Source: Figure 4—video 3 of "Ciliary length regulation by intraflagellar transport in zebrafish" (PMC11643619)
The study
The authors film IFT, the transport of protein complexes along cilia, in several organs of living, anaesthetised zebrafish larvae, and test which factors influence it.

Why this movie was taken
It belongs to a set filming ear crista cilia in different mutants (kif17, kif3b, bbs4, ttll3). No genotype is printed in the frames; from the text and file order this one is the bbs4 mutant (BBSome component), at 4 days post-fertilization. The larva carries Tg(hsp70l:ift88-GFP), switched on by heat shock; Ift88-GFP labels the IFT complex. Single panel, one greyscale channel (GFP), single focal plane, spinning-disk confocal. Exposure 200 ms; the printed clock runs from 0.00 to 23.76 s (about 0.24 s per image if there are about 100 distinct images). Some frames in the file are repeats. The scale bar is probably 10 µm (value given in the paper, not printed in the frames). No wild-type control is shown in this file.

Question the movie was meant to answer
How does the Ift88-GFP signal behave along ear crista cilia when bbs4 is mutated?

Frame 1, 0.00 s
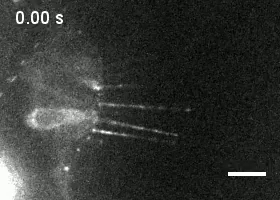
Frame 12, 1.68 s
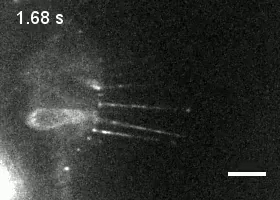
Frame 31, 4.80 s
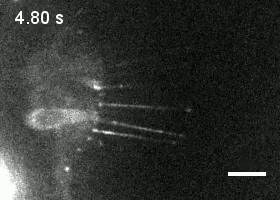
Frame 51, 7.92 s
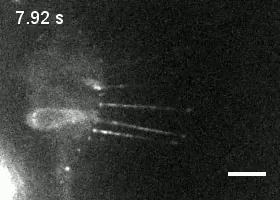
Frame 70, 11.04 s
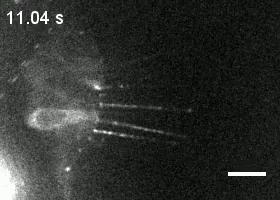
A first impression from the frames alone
Outward trains are slow along one whole cilium, although its neighbour has similar length and presumed genotype. In the flask-shaped cell's cilium, both the outermost early train (about 0.2 to 0.3 µm/s) and the later cluster (about 0.24 µm/s) are slow, at different times and distances. In the neighbour of similar visible length a followed train holds about 0.4 µm/s. Trains returning in the slow cilium still reach about 1 µm/s. This hints at a cilium-wide, outward-specific setting, such as motor mix, tubulin modification or hair-cell maturity, rather than length, temperature or Bbs4 loss alone. The host cell also shows the strongest cytoplasmic Ift88-GFP, so overexpression may contribute. Only a few trains were followed.

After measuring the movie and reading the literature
One cilium's outward trains are mostly slower
In one of three long sensory cilia in a single fish ear, most outward-moving protein trains travel about a quarter to a third slower than is typical in the two cilia beside it, but about three of its eleven tracked trains move at normal speed, and whether inward trains are also slower could not be settled.

Intraflagellar transport trains carry material out along a cilium and back. The first reader proposed that outward trains are slow along the whole of one cilium in a bbs4 mutant crista, but not in a neighbour of similar length.

Three things are missing. No second bbs4 larva or marker is available to test cause. Inward speed came out differently by two methods. And the claim rests on 1 cilium of 3, in one larva.

The difference in typical outward speed is there. The two trains the reader followed measure 0.28 and 0.24 µm/s, against 0.41 for the long train next door. An unguided detector checked on synthetic outward trains gives medians of 0.32 against 0.40 and 0.42; autocorrelation gives 0.30, 0.42 and 0.41. With about a dozen linked tracks per cilium, p is 0.007 against one neighbour and 0.06 against the other, uncorrected. It has the lowest median of 26 crista cilia measured, but overlaps the slowest kif17 cilium.

"Along one whole cilium" is too strong. The reader named normal-speed outward trains as the refuting result, and 3 of 11 linked tracks run at 0.39-0.52, one clear by hand at 0.44. Slow trains of 0.18-0.30 also occur in both neighbours.

"Outward-specific" is unresolved. Three hand-traced inward trains run at 1.2-1.5 µm/s, not slower than next door. The unguided detectors say the opposite: 0.55 against 0.80 and 0.80, and 0.76 against 1.00 and 1.08. The first of these reads inward speed low even on synthetic trains, so neither side is secure.

The most ordinary reading fits best: a mixture of slow and normal trains, with more slow ones in this cilium. Spread between cilia is similar in other movies. A faster train does approach the slow bright one, which brightens fourfold and then appears to shed a backward packet. But contact is not resolved, brightening began earlier, and the slow train was slow beforehand. Overexpression in the flask-shaped cell is possible but confounded, and a stationary spot 4.7 µm out makes the cell-cilium link uncertain.

Figure 4A shows this field, but its kymograph matches the faster top neighbour; pooled histograms hide single cilia. Supplementary file 2 and several figures were not opened. Cell-to-cell variation in IFT speed is established in mouse olfactory neurons. What remains new is one example in a zebrafish crista.

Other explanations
1. Chance from about a dozen tracks per cilium and a cilium chosen because it looked slow, about 20%. For: p=0.06 against bot, uncorrected. Against: autocorrelation and detector agree.
2. Cilium-level setting such as motor mix or maturity, about 15%. For: all thirds slow. Against: normal-speed trains. Outward-only or both directions: unresolved.
3. Ift88-GFP overexpression, about 10%. For: the kif17 movie with brightest cells (243-249) is slow (0.36-0.44). Against: signal sampled beside bot (124) is near MID (133), yet bot is faster; kif3b cells (148-185) are brighter than MID's but trains faster (0.54-0.60). Display scaling, larva and genotype are confounded.
4. Tilt, about 5%. For: unguided inward speeds fall by a similar ratio. Against: 0.28/0.42 needs about 48 degrees, i.e. about 19 µm of depth along 17 µm, in one focal plane (inference; no z-stack); hand-traced inward trains not slowed; normal outward trains present. Clock or scale error cannot differ between cilia of one movie.
5. Two overlapping cilia, about 5%. A stationary spot lies 4.7 µm from the apex, so the flask-cell link and the equal-length premise are both uncertain.

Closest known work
Nearest, opened: PMC4284812 (Williams et al. 2014, passages), mouse olfactory neurons: IFT velocity varies stochastically between neurons, with cilia of one neuron alike (P<0.0001; 300 cilia, 55 neurons), and outward and inward speeds correlate. Same: cell-to-cell IFT speed differences in one tissue. Differs: multiciliated mouse cells. Left as new: only an example in a zebrafish crista kinocilium, 1 cilium. Our unguided inward data would even agree with correlated directions.
PMC11643619 (source, passages opened): cites Williams et al. as similar speeds within a cell type.
PMC11770126 (abstract only): VashL knockout in Chlamydomonas causes frequent train stoppages; differs in organism and genotype.
PMC5662288 (abstract only): trains split and mix at the tip in Chlamydomonas; here a merge and split are only suggested, mid-cilium.

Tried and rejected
- First detector pass: MID 0.28, top 0.42, bot 0.44, but speeds locked to sampling steps; replaced by an oversampled version checked on synthetic trains.
- A cubic-spline version returned no output.
- Drift, repeated frames, scale: rejected as causes.
- Bbs4 loss or temperature alone: cannot explain a difference between cilia of one larva (inference).
- Length alone: not favoured; visible lengths about 22-24 µm, or about 18 µm for MID if the stationary spot is its base, and the paper finds no length effect.
- Outward-specific slowing: not kept, because hand traces and unguided detectors disagree on inward speed.
- Queuing as the main explanation: dropped after weighing a check.
- Absolute speed between movies as evidence on genotype: rejected; the ift88 morphant movie is faster than the control here.

